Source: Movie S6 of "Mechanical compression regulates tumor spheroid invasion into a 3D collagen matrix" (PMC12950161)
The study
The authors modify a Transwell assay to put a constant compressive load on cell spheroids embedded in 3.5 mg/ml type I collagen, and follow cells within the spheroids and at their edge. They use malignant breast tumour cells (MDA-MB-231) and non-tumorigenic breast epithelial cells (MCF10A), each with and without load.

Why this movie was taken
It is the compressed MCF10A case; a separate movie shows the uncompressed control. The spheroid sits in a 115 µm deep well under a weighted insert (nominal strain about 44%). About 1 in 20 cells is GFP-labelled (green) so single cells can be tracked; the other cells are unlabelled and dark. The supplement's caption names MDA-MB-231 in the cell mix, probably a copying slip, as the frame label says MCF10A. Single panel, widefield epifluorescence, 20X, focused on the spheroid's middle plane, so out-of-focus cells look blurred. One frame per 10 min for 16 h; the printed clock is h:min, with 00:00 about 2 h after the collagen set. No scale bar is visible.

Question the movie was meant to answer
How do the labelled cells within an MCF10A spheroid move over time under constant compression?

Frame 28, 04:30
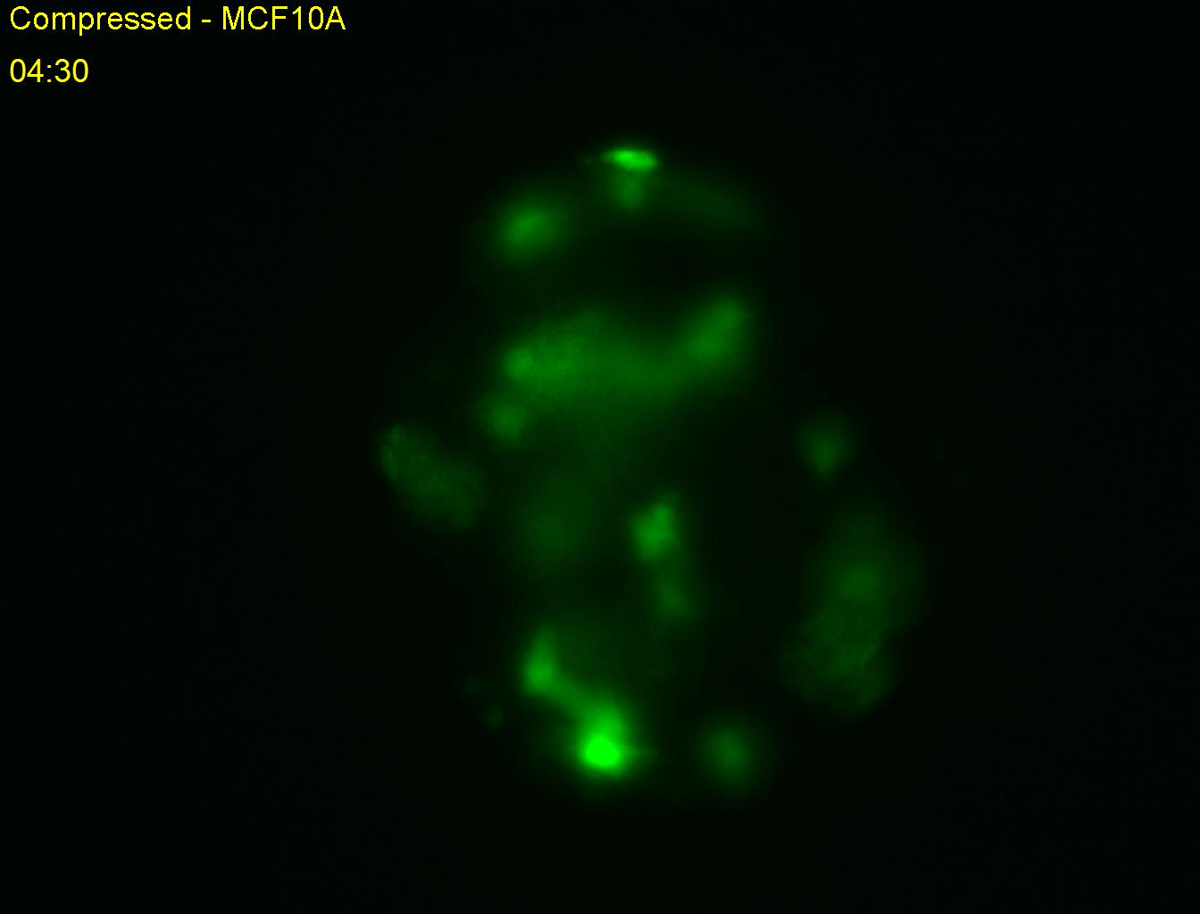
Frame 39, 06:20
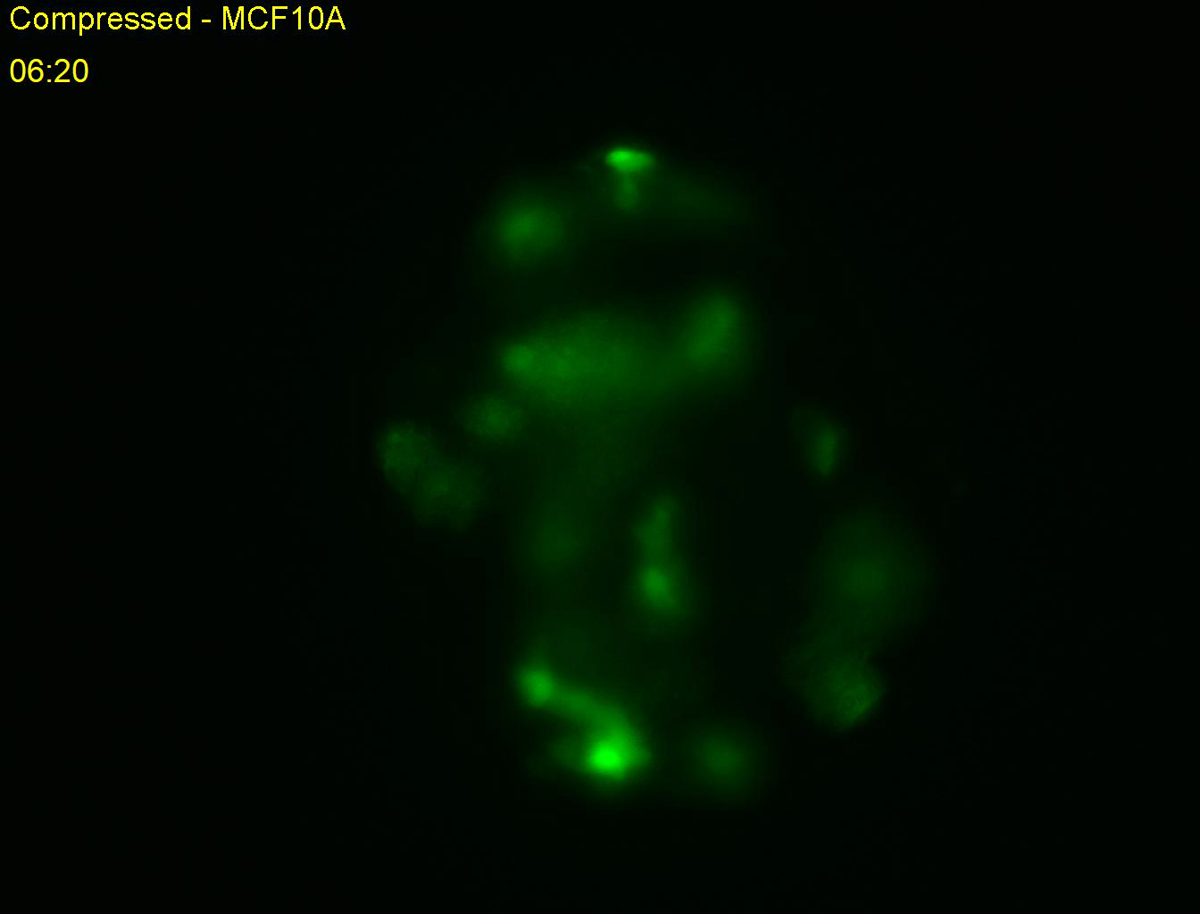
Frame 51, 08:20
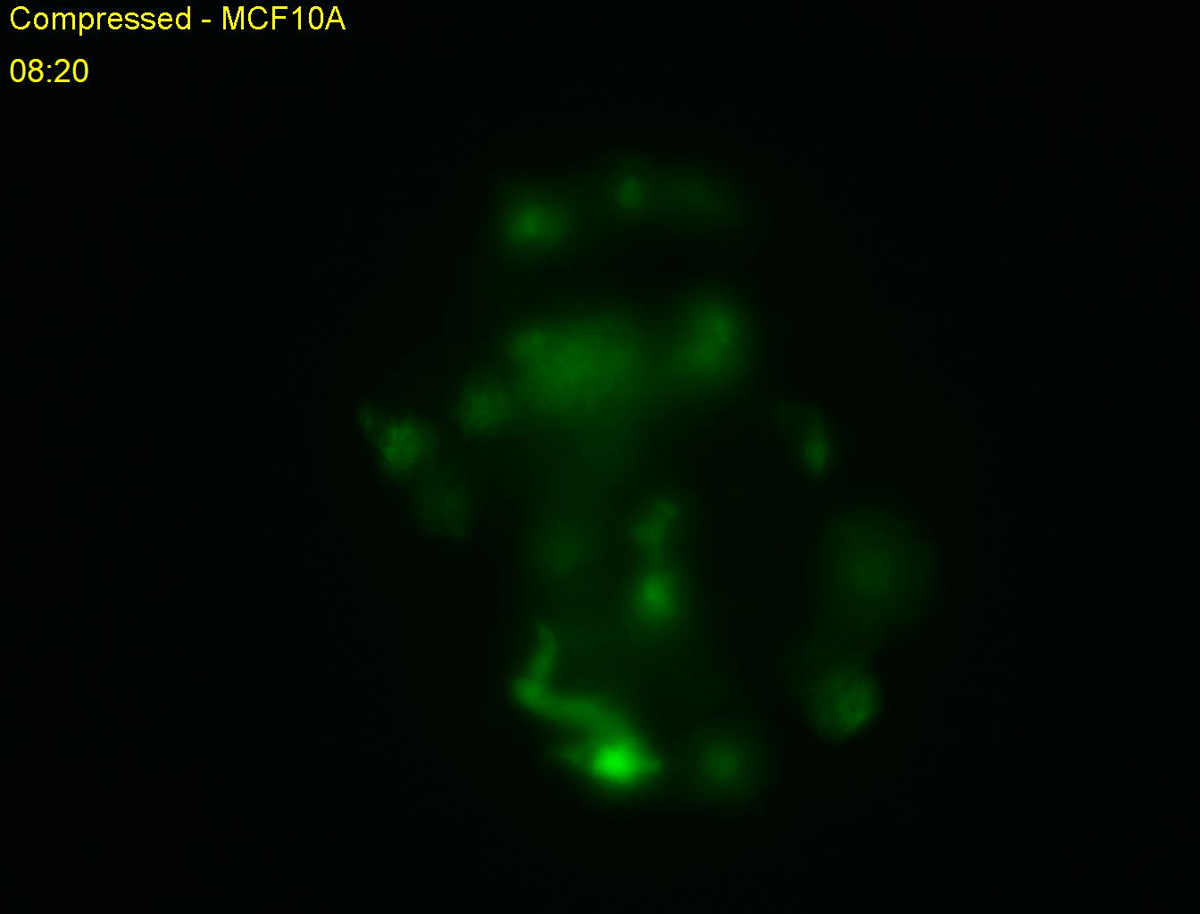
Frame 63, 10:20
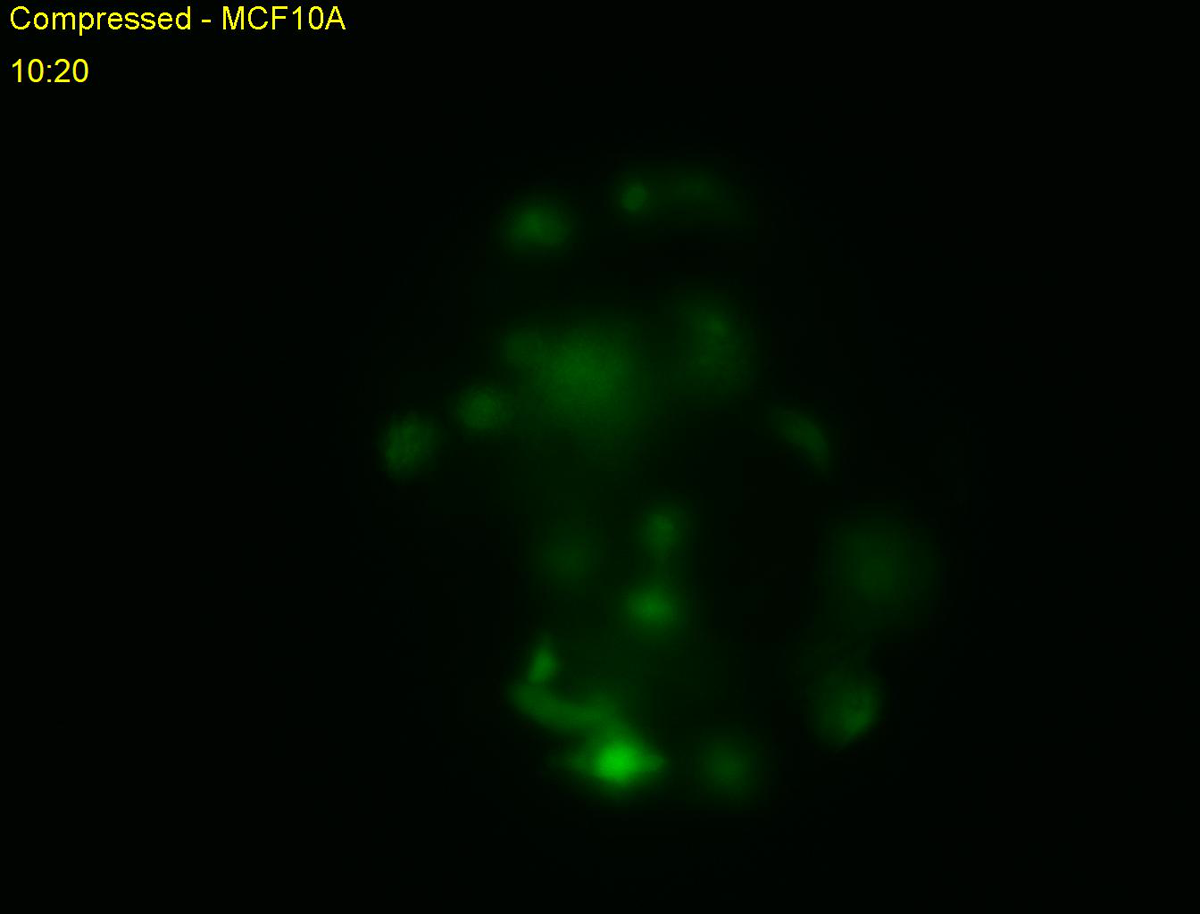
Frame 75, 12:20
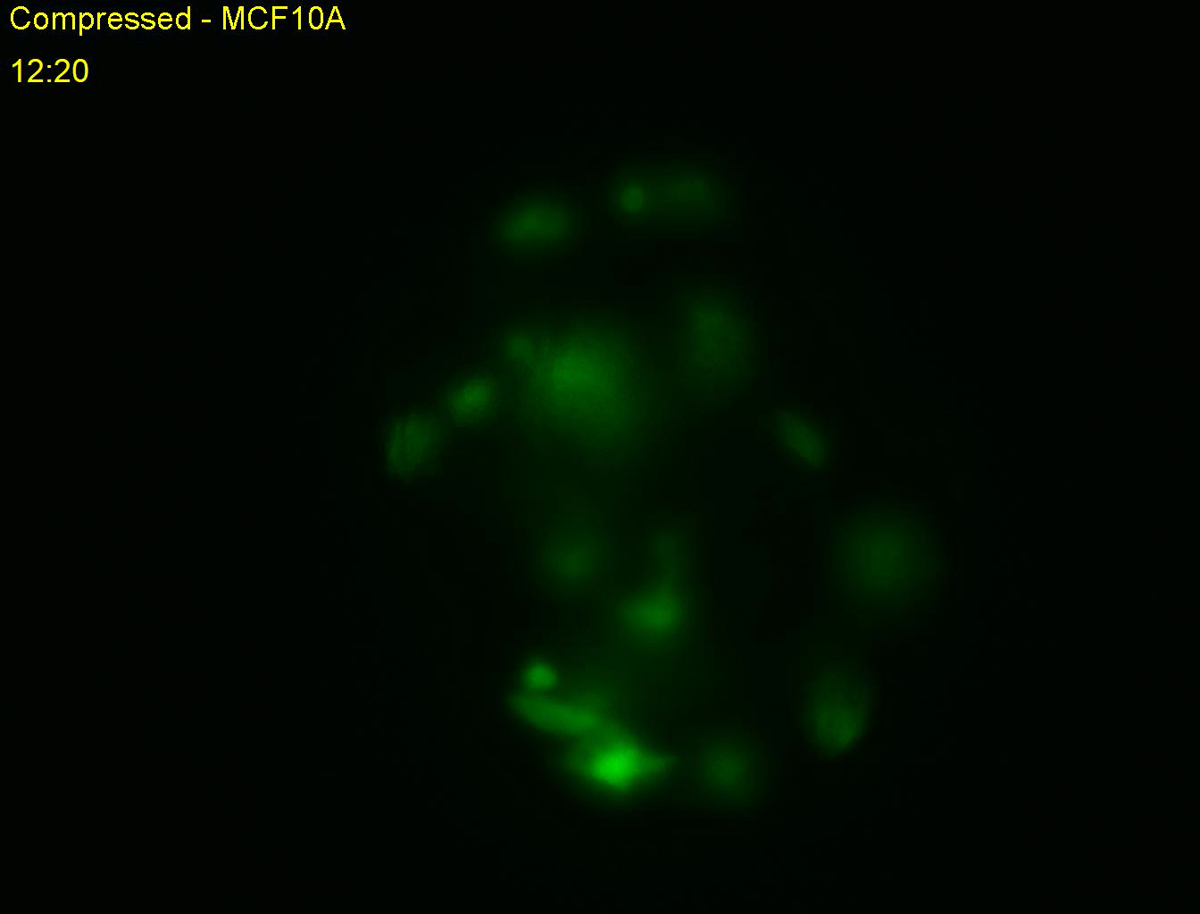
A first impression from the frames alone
A bright cell body slides along an elongated profile, passes the dimmer partner's place and draws in the remnant behind it. Seen: at 04:30 the bright lobed body leads and the other end is dim. By 06:20 the brightest part is in the formerly dim end and a thin remnant lies behind. The remnant becomes a stalk with a knob (11:00 to 12:10), a taper, then almost nothing at 16:00. Known: cells in confined spaces can move the nucleus and cytoplasm through a process already extended ahead, then retract the tail. Inference: this may be such a translocation inside a packed, non-malignant epithelium under load, where neighbours otherwise barely move. Two cells sliding or changing depth remains a serious alternative.

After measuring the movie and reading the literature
A cell body glides; its remnant vanishes separately
Inside one squeezed ball of normal-like breast cells, one glowing cell body slides about 28 micrometres to the place of a dimmer neighbour, but most of the piece left behind is not seen to be pulled in: it disappears on the spot between two frames without the body getting measurably brighter.

No nuclear or membrane label and no depth series exist here, so whether this is one cell or more cannot be tested. What follows rests on one event in one spheroid.

Two labelled bodies lie one above the other in the interior of the compressed MCF10A spheroid. In frames 18-28 a dark valley of 45-57 grey levels separates peaks of 122-175 and 73-90. Two bodies are likely, though the valley stays above background and fills before the slide, so a thin link is possible.

The slide is real. From frame 30 to 37 the bright peak crosses the gap step by step, 12.9 um in 70 min, then creeps on to the dim partner's place, about 28 um in all. It is the largest four-hour displacement of 242 tracks in four movies. It is not unusually fast overall: only the chosen 70 min exceeds the paper's mean path speed.

The first reader's test, a conserved total, is roughly passed: 354-376k during the approach and passage. Two overlapping cells would pass it too, and the sum is good only to 10-20%, falling to 293-300k after the knob is lost and climbing to 371k at the end.

That the remnant is drawn in is not supported for most of its signal. It does not empty as the body leaves: 109k at frame 38, 145k at frame 61. It then declines to 93k by frame 74, which could be real retraction. Between 12:10 and 12:20 a round spot 9.4 um wide loses 34,604 units while the body changes by -213; the body's normal step is about 16,000, so the missing gain is about two standard deviations. Nothing else in the spheroid changed sharply at that step, and pixels there had been updating, so a focus shift or stuck video block is unlikely. Only a faint stalk, under a fifth of the previous remnant, then shortens into the body. The body's late brightening exceeds that stalk and must have another source.

My reading, at about one in two, is a moving body, a second cell at its goal, and a separate remnant that is lost. Why it is lost is unknown. Against this, a stalk joins knob and body for hours, and no second body is resolved at the end.

The full sequence was not found in three other fluorescence movies. A shortening stalk was seen once in the uncompressed control, so load is not required for that part. Unchecked one-frame losses occur in all four movies.

Fig 2a shows this spheroid's first and last frames only. Body translocation through narrow spaces and migration within mammary epithelium are known.

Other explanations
1. One cell moving its body along its own process and drawing in the tail (first reader), about 0.2. For: continuous peak, roughly conserved total, stalk joining knob and body, slow remnant decline in fr 61-74, signal shift toward the upper body before passage. Against: dark gap for hours; remnant does not empty in fr 38-61; at 74->75 expected gain +34.6k, found -0.2k (about 2 sd). A cell that translocated and then shed its rear would rescue part of it.

2. Two cells sliding or changing depth, no tail, about 0.2. For: total also conserved; two bodies at the start; the body's late rise (176k to 254k raw, fr 75-97) is not explained by the stalk and suggests depth change. Against: the stalk in fr 50-74 and its shortening after fr 75.

3. Drift, focus or codec artefact, about 0.05. Against: global factor 1.0 and a single changed site at 74->75, normal pixel updating, peak unsaturated (maximum 91-133 in fr 28-97). Spheroid drift is real and was mostly early; it was subtracted in a check.

Unassigned, about 0.05.

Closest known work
Nearest opened: PMC11338266 (passages): MDA-MB-231 cells in 3D hydrogel dumbbells extend a protrusion that widens in the next chamber, then the body transits. Same kind of motion; differs in malignant cell, artificial channel, confocal nuclei.
PMC12746711 (passages): mammary luminal cells migrate inside stratified epithelium; it describes forward protrusion and rear contractility. Nearest tissue setting; differs in FGF2-driven organoids without load.
PMC9577106 (passages): compressed MCF10A monolayers become immobile and compact. The expected background; 2D and collective.
PMC12950161 (opened): source; average motility, not this event.
Abstract only: PMC11790904 (neuronal somal translocation), PMC5702049 (sister separation in intestinal organoids; the pair here is not shown to be sisters).
Left as new: only one instance of such a slide in a loaded MCF10A spheroid, with a remnant lost in one frame.

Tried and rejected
First crop was on the wrong cells, discarded. Conserved total as proof of one cell: holds roughly, but two overlapping cells pass it too, so it does not discriminate. Rectangular-box flux replaced by valley-cut flux with two-sided background. Frozen codec block as cause of the knob loss: rejected. Calling the slide faster than the population: dropped, because only the chosen 70 min exceeds the paper's mean path speed and the net rate is lower. Search for a repeat by drift-subtracted tracking and crops: none as clear. First disappearance search returned no output; rerun at half resolution, it recovered the 74->75 and 16->17 events.

